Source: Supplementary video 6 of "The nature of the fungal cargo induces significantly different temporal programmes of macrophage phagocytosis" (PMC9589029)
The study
The authors put mouse macrophages together with different fungi under the same conditions and film them live, to compare migration, uptake and phagosome maturation between fungal targets.

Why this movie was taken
It is one of six representative movies of fungus-macrophage interactions. The caption names no species; from the file order and the look of the fungal cells it is most likely Mucor circinelloides spores, apparently live and not antibody-treated, but this is not labelled. The macrophages are thioglycollate-elicited peritoneal cells from C57BL/6 mice, mixed with fungi at 1:1. LysoTracker Red marks acidic compartments; the fungi carry no stated fluorescent label. Three panels show the same field: left, LysoTracker (orange-red on black); middle, transmitted light; right, merge. Single-plane spinning-disk images, 40x or 60x oil objective, every 2 min according to the methods. The printed clock (h:min:s) runs from 0 to about 3 h 5 min; imaging began roughly 30 min after mixing. The scale bar length is not given.

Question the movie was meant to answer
How do the macrophages and the fungal cells behave over time, and does the LysoTracker signal around any fungal cells change?

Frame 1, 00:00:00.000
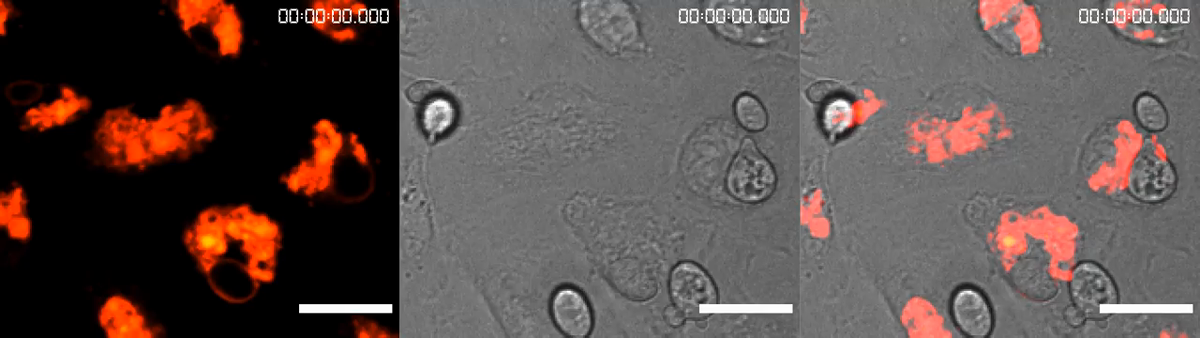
Peritoneal macrophages share this field with oval, thick-walled fungal cells, probably *Mucor* spores. A macrophage normally binds such a target through surface receptors, wraps membrane around it and seals it into a phagosome. Proton pumps and fusion with lysosomes then acidify that compartment and deliver hydrolases. LysoTracker accumulates wherever pH is low, so the movie can test whether spores are taken up, whether their phagosomes become and stay acidic, and whether the fungus resists or grows.

About 30 minutes after mixing, the macrophages are well spread and loaded with acidic vesicles. Uptake has already begun: a LysoTracker rim runs around the far side of the granular, teardrop-shaped fungal cell in the right-hand macrophage, and another outlines a small walled spore at the upper left. Both rims are much dimmer than the lysosomes, as expected for a tight phagosome holding little acidic fluid, so dimness alone does not show poor maturation. The brightest rim surrounds a granular oval body in the lower central macrophage, but this lacks the spores' dark, refractile wall and could be the nucleus. The free spores lack a rim, which argues against simple dye binding to spore walls. One of them, beside the lower macrophage, carries two rounded projections, possibly buds. No hyphae are visible.

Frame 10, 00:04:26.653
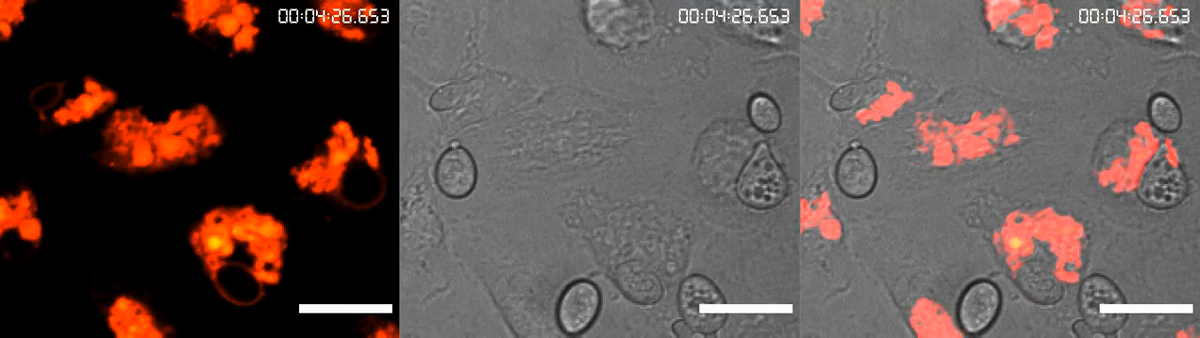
The macrophages hold on to the fungal cells they have already wrapped, while the unwrapped ones stay loose. The spore that sat beside the upper-left macrophage has been displaced: at the start it lies above the focal plane with a short stalk, and within two minutes an oval cell with a small knob appears just below that spot, without a LysoTracker rim. The lower free spore also turns and then swings partly back. Such quick shifts suggest weak adhesion and fluid motion or passing contact rather than active pulling by a macrophage.

In contrast, the rimmed granular cell and upper-left spore keep their places against their hosts' lysosome clusters, as expected if membrane encloses them. A few acidic vesicles now lie beside the upper-left spore; these could be lysosomes arriving to fuse, but focus could also explain them. Both rims stay thin and much dimmer than the lysosomes, with no clear gain or loss in four minutes. The rim around the lower macrophage's oval body, possibly its nucleus, is slightly dimmer than at the start. The knob could be a bud or attached material, and the spore at the lower right keeps its two projections.

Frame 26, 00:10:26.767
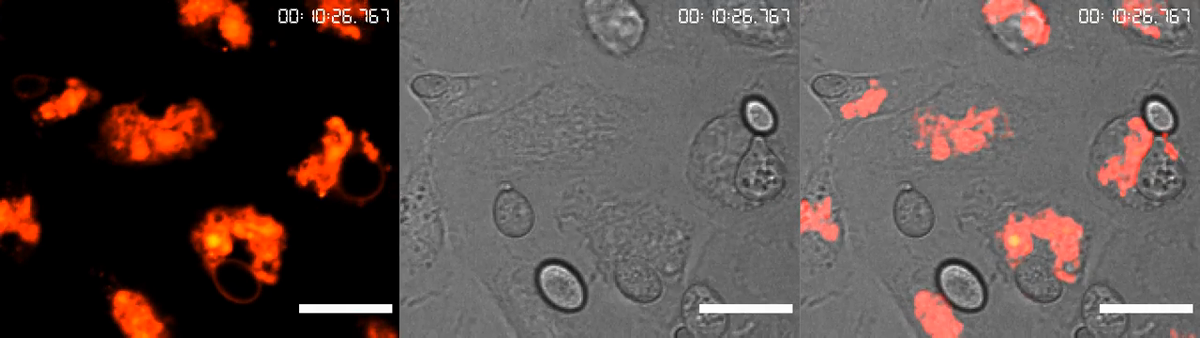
The macrophages keep their enclosed fungal cells without visibly acidifying them further. At the upper left, the ringed spore shifts and turns together with its host, whose outline now tapers around it, as expected for a phagosome carried by a moving macrophage. Its LysoTracker rim stays faint but closed, and the vesicles noted beside it lie at the tip of the lysosome cluster, which weakens the suggestion that they were fusing with the phagosome.

The granular cell's rim again runs right around its far side, as it has since the start, so the right-hand macrophage had probably already enclosed it rather than still advancing over it. That cell tapers toward the small spore above, and the two stay together. They may be joined or simply pressed in contact, but only the granular cell has a rim, so the pair is probably not enclosed as one cargo.

The unringed fungal cells remain loosely held. The knobbed one pivots, then travels a short way by ten minutes; the one at the lower right swings up and back, and its two blunt projections move with it, so they are attached. The brighter outlines of some spores probably reflect focus, not germination; no hyphae appear.

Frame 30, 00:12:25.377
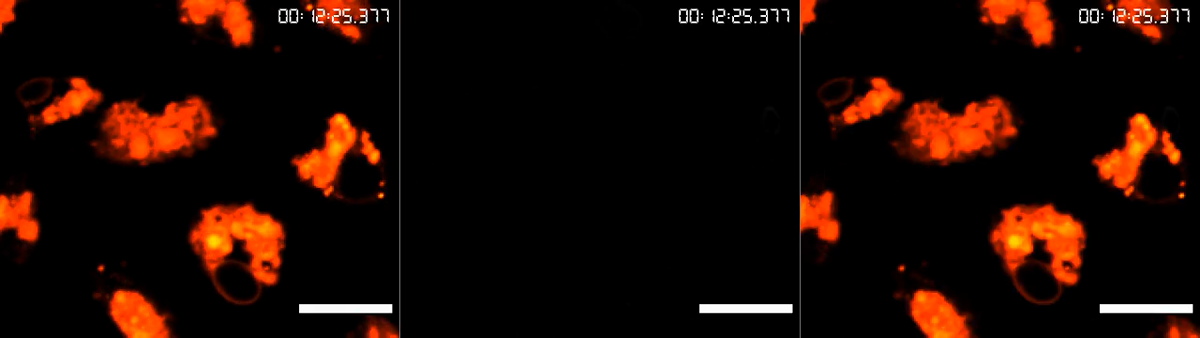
The right-hand macrophage now has acidic vesicles beyond its main lysosome cluster: a few small LysoTracker puncta lie along the far and lower margins of the granular fungal cell. Their position fits lysosomes spread through the thin host cytoplasm around the phagosome, which agrees with this cell being enclosed already. Whether they are docking or fusing is unclear, because the rim between them stays thin and is, if anything, fainter, so there is no sign of added acidity.

The upper-left spore keeps its faint closed rim beside the lysosome cluster. The lower macrophage's oval body, possibly its nucleus, holds its place between its flanking lysosomes, and its rim has dimmed a little further since the start. Most lysosome clusters look slightly brighter, and stray puncta appear elsewhere too; a change shared by so many cells could come from focus or exposure rather than simultaneous acidification. Transmitted light is missing here, so the unringed fungal cells and macrophage edges cannot be assessed.

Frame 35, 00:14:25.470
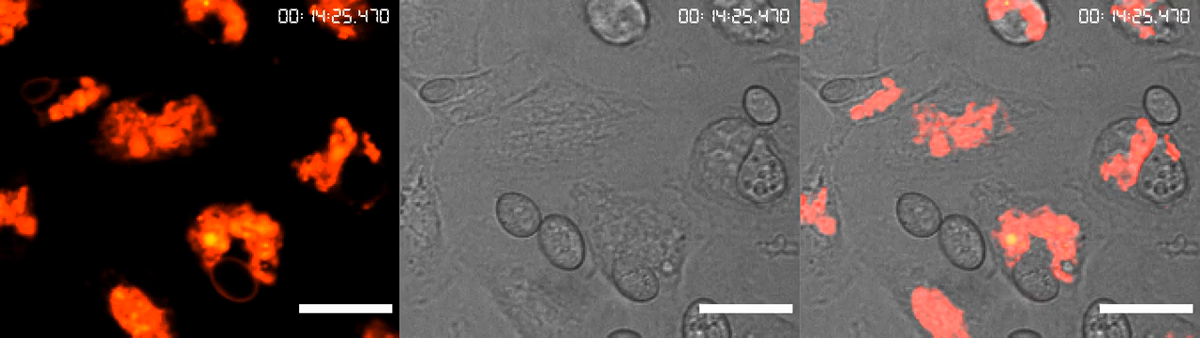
The right-hand macrophage still holds the granular fungal cell: with transmitted light back, its rounded outline runs around the teardrop-shaped cell, whose narrow end points at the small spore outside. The complete rim seen since the start already indicated enclosure, so this is continued holding rather than fresh engulfment, and one plane cannot show whether the phagosome is sealed. The rim is now barely visible and broken, with puncta left only along the lower margin. Stray puncta elsewhere faded too, so focus or exposure could explain much of this change.

The lower macrophage's oval body keeps a thin rim, dimmer by about a quarter than at the start, while lysosomes still pack both flanks. Its granular texture and lack of a thick wall leave the nucleus as a likely identity. The upper-left spore stays faintly but completely ringed. Two unringed spores lie touching beside the lower macrophage without being wrapped. The fungal cells show no hyphae, so limited acidification cannot yet be tied to growth.

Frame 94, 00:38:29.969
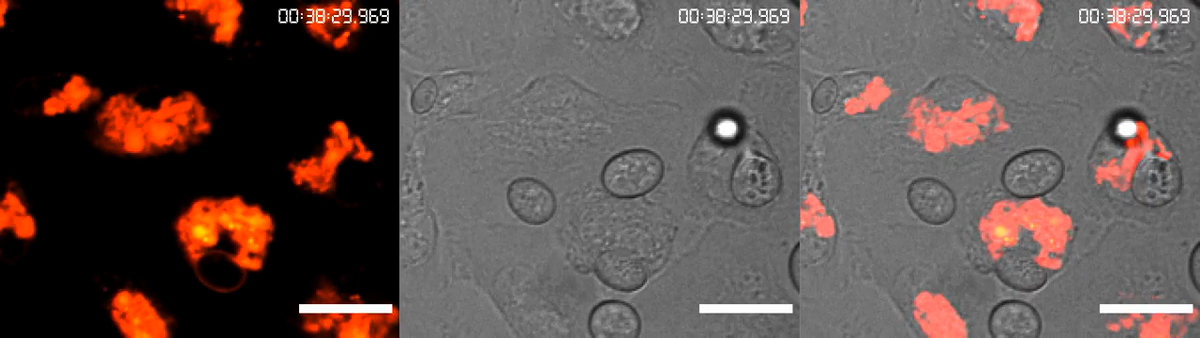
The free spores appear to begin swelling, the stage before germ tubes in which ellipsoidal *Mucor* spores take up water and build wall (PMC10849972). By 38 minutes the large spore beside the lower macrophage and the knobbed one have each gained about a tenth in outlined area over the past 14 to 22 minutes, although focus can bias so small a change. The enclosed granular cell's rounded body hardly changes.

The right-hand macrophage keeps that cell, and its LysoTracker rim is visible from about 16 to 30 minutes, then fades to fragments from 32 minutes, just as nearby lysosomes briefly brighten. The upper-left spore's closed rim breaks up between 20 and 22 minutes and is barely traceable afterwards, through lost acidity or a focus change. The rim around the lower macrophage's oval body, probably its nucleus, dims until about 30 minutes, then holds steady.

The small spore tips up out of focus, then shifts over the right-hand host, without a rim to show enclosure. The touching spores separate by 22 minutes; one reaches the lower macrophage's upper edge without being wrapped, and another arrives below. The small knob does not elongate.

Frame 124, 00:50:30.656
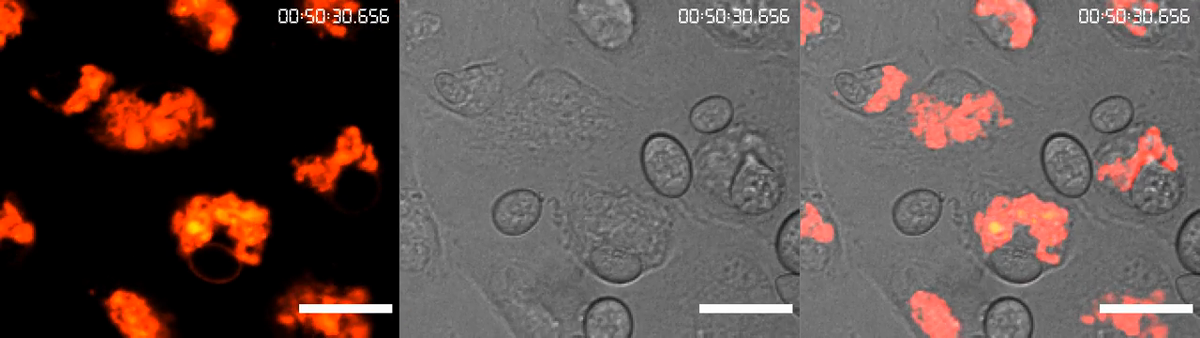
The upper-left macrophage brings acidic vesicles around its spore: an arm of lysosomes extends beneath it from about 42 minutes, so vesicles now flank both sides. A faint LysoTracker rim returns with it, and puncta appear along the spore's far margin, where one remains at 50 minutes. The rim's earlier disappearance was therefore not lasting loss of acidity. Lysosomes may be moving around the phagosome to dock, but fusion is not resolved.

The granular cell's rim is continuous again at 42 to 44 minutes, nearly gone at 46 to 48, and faint by 50. Such switching within one two-minute step suits a shift in focus at least as well as a real swing in pH. The right-hand macrophage does not take in the small spore, which stays above the focal plane until about 46 minutes, then settles unringed beside the host's upper edge; it had probably not been pulled onto the host.

The lower macrophage's oval body and its rim are unchanged. The large free spore pivots away toward the right-hand macrophage without being wrapped, and its outline is about 6 per cent larger than at 38 minutes. No hyphae emerge.

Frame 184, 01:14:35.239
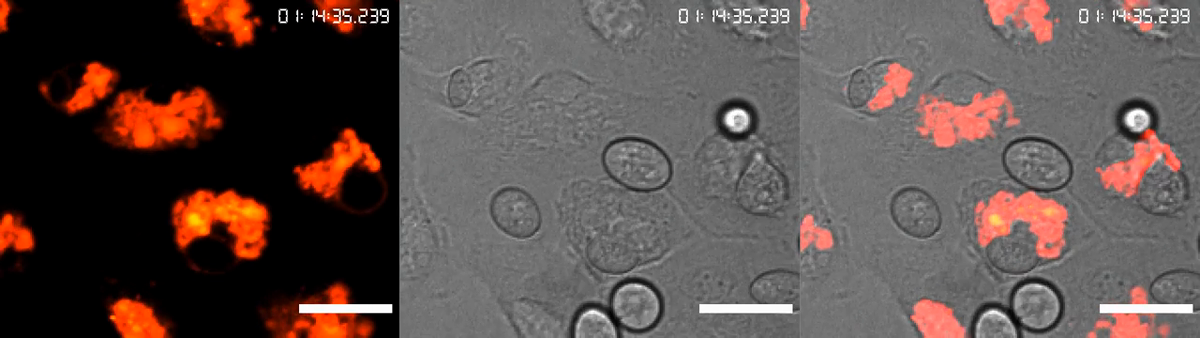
The free spores keep swelling while those inside macrophages do not: since 50 minutes the large spore's outline has gained about 16 per cent in area and the small-knobbed spore's about 10 per cent, but the granular cell's body and the upper-left spore are no larger. Swelling without any hypha suits the early, non-polar phase of germination.

The right-hand macrophage keeps the small spore at its edge without engulfing it. From about 58 minutes the spore rises out of focus, swings around the host's upper margin and ends nearly end-on, unringed. Its repeated return makes a flexible attachment more likely than chance contact, though whether to the macrophage or to the granular cell's tip is unclear.

LysoTracker does not build steadily. The granular cell's rim is lost from 58 to 64 minutes and returns by 66; the rim around the lower macrophage's oval body holds through 64 minutes and drops abruptly by 66. These opposite steps argue against a uniform exposure shift and suggest local focus. The upper-left spore keeps a faint rim and nearby vesicles.

The large free spore rocks beside the lower macrophage unwrapped, and another spore joins the one below.

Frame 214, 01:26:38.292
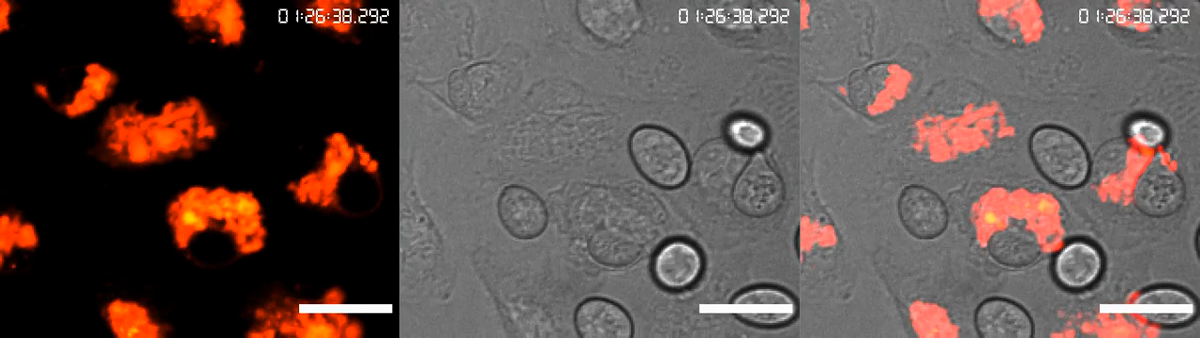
The macrophages keep their enclosed fungal cells for another twelve minutes without a lasting rise in LysoTracker around them. The granular cell's rim is clearest at 16 minutes past the hour, vanishes by 18 to 20, and is back, thin, from 22. Loss and return within single two-minute steps is more easily explained by focus than by repeated changes in pH. The lower macrophage's oval body, probably its nucleus, shows only a trace of rim. Puncta persist at the upper-left spore's far margin, without a continuous ring.

The small spore rocks and tilts but stays by the granular cell's pointed end, which is drawn out toward it again. This favours a link to that cell over a hold by the macrophage, though a strand of host membrane remains possible.

The free spores go on enlarging, by about 5 per cent in outline for the large one and 8 per cent for the small-knobbed one since 1 h 14 min. They are still not engulfed. The large one swings back and forth, and one of the lower pair slides to the lower macrophage's edge, where contact alone has not triggered wrapping. No hyphae appear.

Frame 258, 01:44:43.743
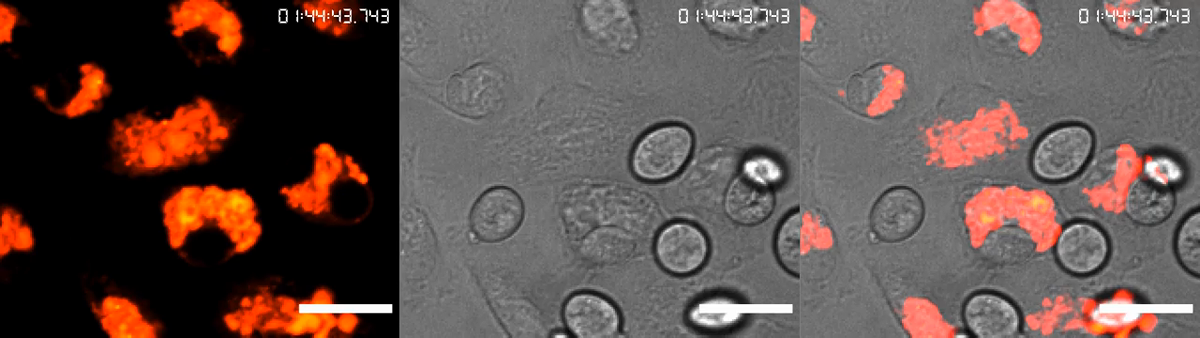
The free spores continue to swell: the large one's outline is about 8 per cent bigger than at 1 h 26 min and the small-knobbed one's about 15 per cent. Macrophages still retain the granular and upper-left cells without a lasting gain in LysoTracker. The granular cell's rim is missing from about 32 to 36 minutes past the hour and is back by 40 to 44, no stronger than at earlier peaks. Its drawn-out tip shows to about 34 minutes, then the small spore swings around and partly over that end, hiding it; a flexible link would allow this, though rotation of the pair could look similar.

The lower macrophage's oval body, probably its nucleus, gains a partial rim and loses it. In the top macrophage, lysosomes curve around a dark space from about 32 minutes, with an intermittent thin rim; with no walled cell visible there, a nucleus is likelier than a phagosome.

Free spores move without being wrapped; the round one shifts along the lower macrophage's edge and back within minutes. From 40 to 42 minutes the bottom spore shows a narrow stalk, no longer clear at 44. It could be a germ tube, bud neck or attached material, so germination is not established.

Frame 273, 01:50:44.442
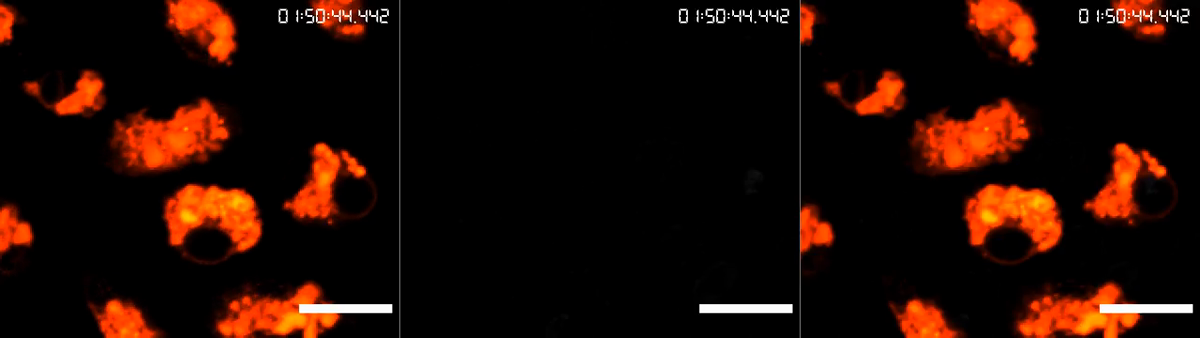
The lower macrophage's oval body regains its border: LysoTracker marks only fragments of its outer side at first, then builds into a thin, nearly continuous rim between about 46 and 50 minutes past the hour. The body has no refractile wall and has not enlarged, so it is more likely the nucleus, outlined by a thin layer of cytoplasm and vesicles, than a phagosome. If so, this gain says nothing about maturation. The granular cell and upper-left spore keep their faint rims almost unchanged over the same minutes.

The small spore swings further over the granular cell and stands nearly end-on by 48 minutes, with the granular cell's bright tip still just visible beside it, as a flexible link would allow. The bottom spore shifts upward at 46 minutes and shows its stalk again, now clearly ending in a blunt knob with a smaller bump beside it. The projections are thus real, but neither lengthens into a hypha. The large free spore pivots without being wrapped. Transmitted light is missing at the end, so later contacts cannot be judged.

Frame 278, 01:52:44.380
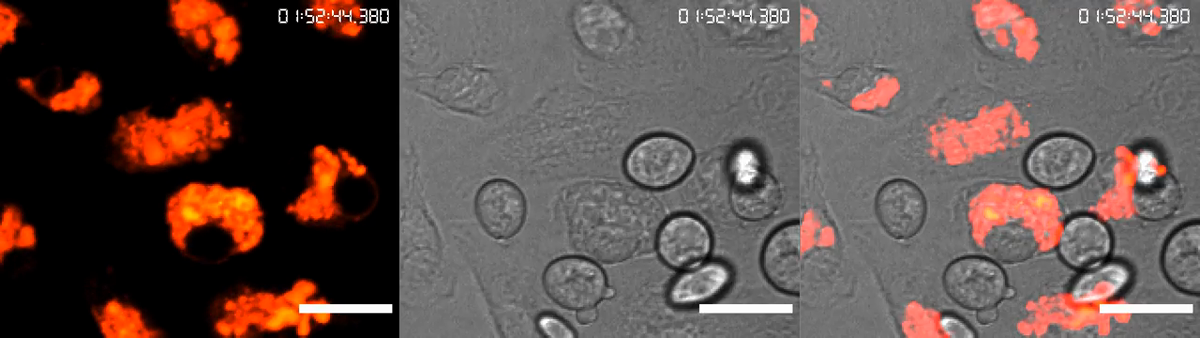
The lower macrophage's oval body loses much of the border it had just rebuilt within two minutes, while the lysosomes flanking it stay bright. The rims around the granular cell and the upper-left spore do not change, so a focus shift across the whole field is unlikely; a small tilt or shape change around this body, probably the nucleus, would be enough. The two better-supported phagosomes therefore keep their weak LysoTracker border without visible maturation.

With transmitted light back, the small spore still stands nearly end-on against the granular cell, consistent with their suspected link. The round spore presses against the lower macrophage's edge and touches an elongated spore, yet neither shows an acidic rim or clear wrapping.

The spore just below that macrophage bears two small, blunt projections. *Mucor* can grow as multi-budded yeast when oxygen is low or carbon dioxide high (PMC3764228), so these could be buds, but attached particles remain possible. Neither is elongated like a hypha. All the free spores remain plump, unengulfed and without germ tubes.

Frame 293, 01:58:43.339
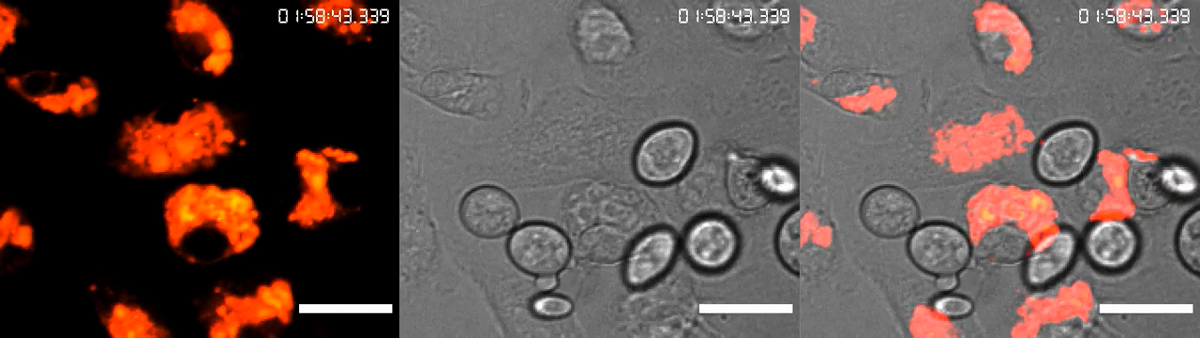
The right-hand macrophage keeps the granular cell, but the cell turns inside its host: by 56 minutes past the hour its pointed end swings from beneath the small spore to the opposite side. Its LysoTracker rim is still clear at 56 minutes and disappears at 58, after the turn has begun, so a tilt out of the focal plane explains the loss as well as a change in acidity. Because the tip now faces away from the small spore, a link between them no longer explains the drawn-out end.

In the lower macrophage, an acidic punctum appears on the outer side of the oval body, probably its nucleus, and the rim is slightly clearer. The upper-left spore is again thinly ringed. In the top macrophage, lysosomes form a crescent around a granular area with a faint partial rim; a nucleus fits at least as well as a phagosome.

The round spore leaves the lower macrophage without being engulfed as the elongated spore turns in between. Below, the larger projection of the two-knobbed spore lies between it and a small oval cell. They could be a budding chain or adhering cells. The large free spore has grown a further 3 per cent; no hypha is visible.

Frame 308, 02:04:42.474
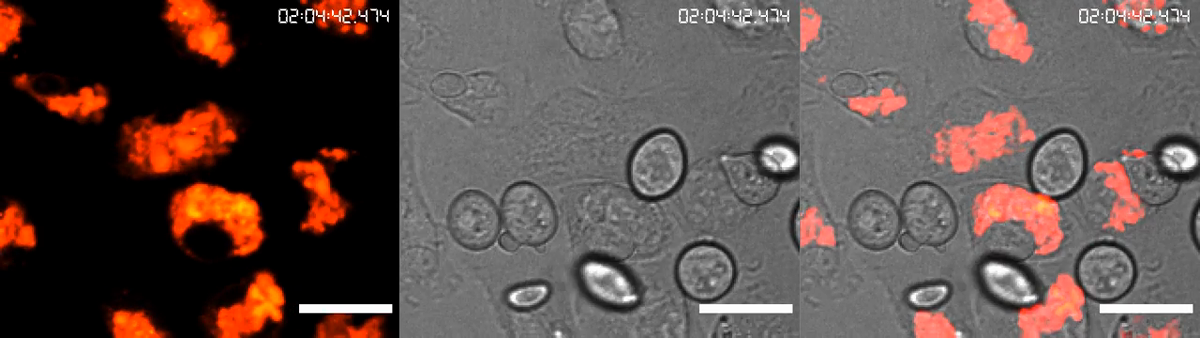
The right-hand macrophage keeps the granular cell, but no LysoTracker rim is visible around it through these six minutes. The cell still lies turned, with its tip facing away from the small spore, so changed orientation or focus may hide the rim. The upper-left spore stays with its host, faintly ringed, with acidic vesicles at its far side.

Around the lower macrophage's oval body, probably its nucleus, puncta come and go and the rim is only a trace. In the top macrophage, the lysosome crescent closes into a compact diagonal band, so a phagosome there is less likely. The bottom macrophage shows a faint acidic arc at 2 h 2 min that nearly vanishes two minutes later; no walled cell lies inside it, so it too may outline a nucleus.

The small oval cell drifts away from the two-knobbed spore by 2 h, which argues against a budding chain. The knob stays with the large spore as it rolls up beside its round neighbour, the spore with the tiny knob, still consistent with a bud, but it does not lengthen. The elongated spore swings below the lower macrophage, unwrapped.

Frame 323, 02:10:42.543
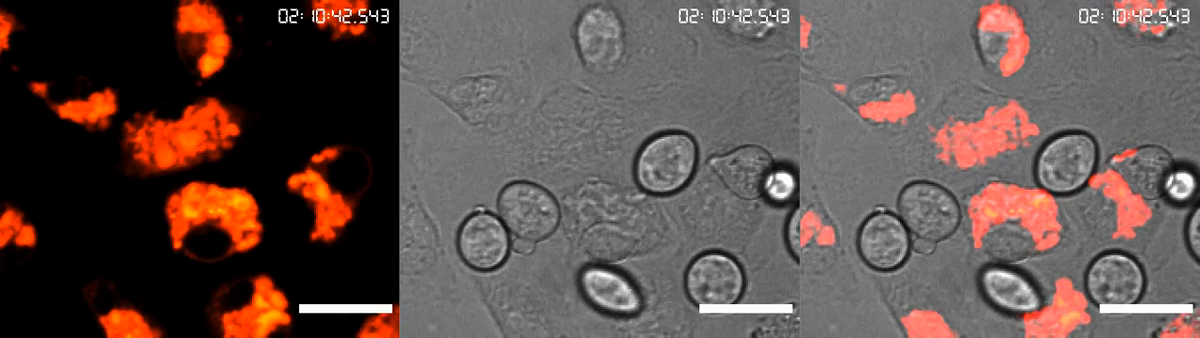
The right-hand macrophage's phagosome becomes visibly ringed again: LysoTracker traces a partial arc on the granular cell's far side at 2 h 8 min, then a nearly continuous but thin rim by 2 h 10 min. Its earlier absence was therefore not a permanent loss of acidity. The border of the lower macrophage's oval body also sharpens, while the upper-left spore loses most of its rim as it blurs in transmitted light. Focus therefore probably contributes.

In the top macrophage, the compact lysosome band reopens into a crescent beside a dim oval space, and the bottom macrophage's lysosomes bend around a rounded dark space with a thin rim. Neither space contains a walled spore in transmitted light, so both are more likely nuclei. Thin rims of this kind are thus not specific for fungal cargo.

The small oval cell drifts out of the field, free of any host. The larger knob stays with its spore as the round neighbour swings below, still without lengthening. The free spores are visibly rounder and larger than in the first hour, the large one by about two fifths since 50 minutes, yet no hyphae appear.

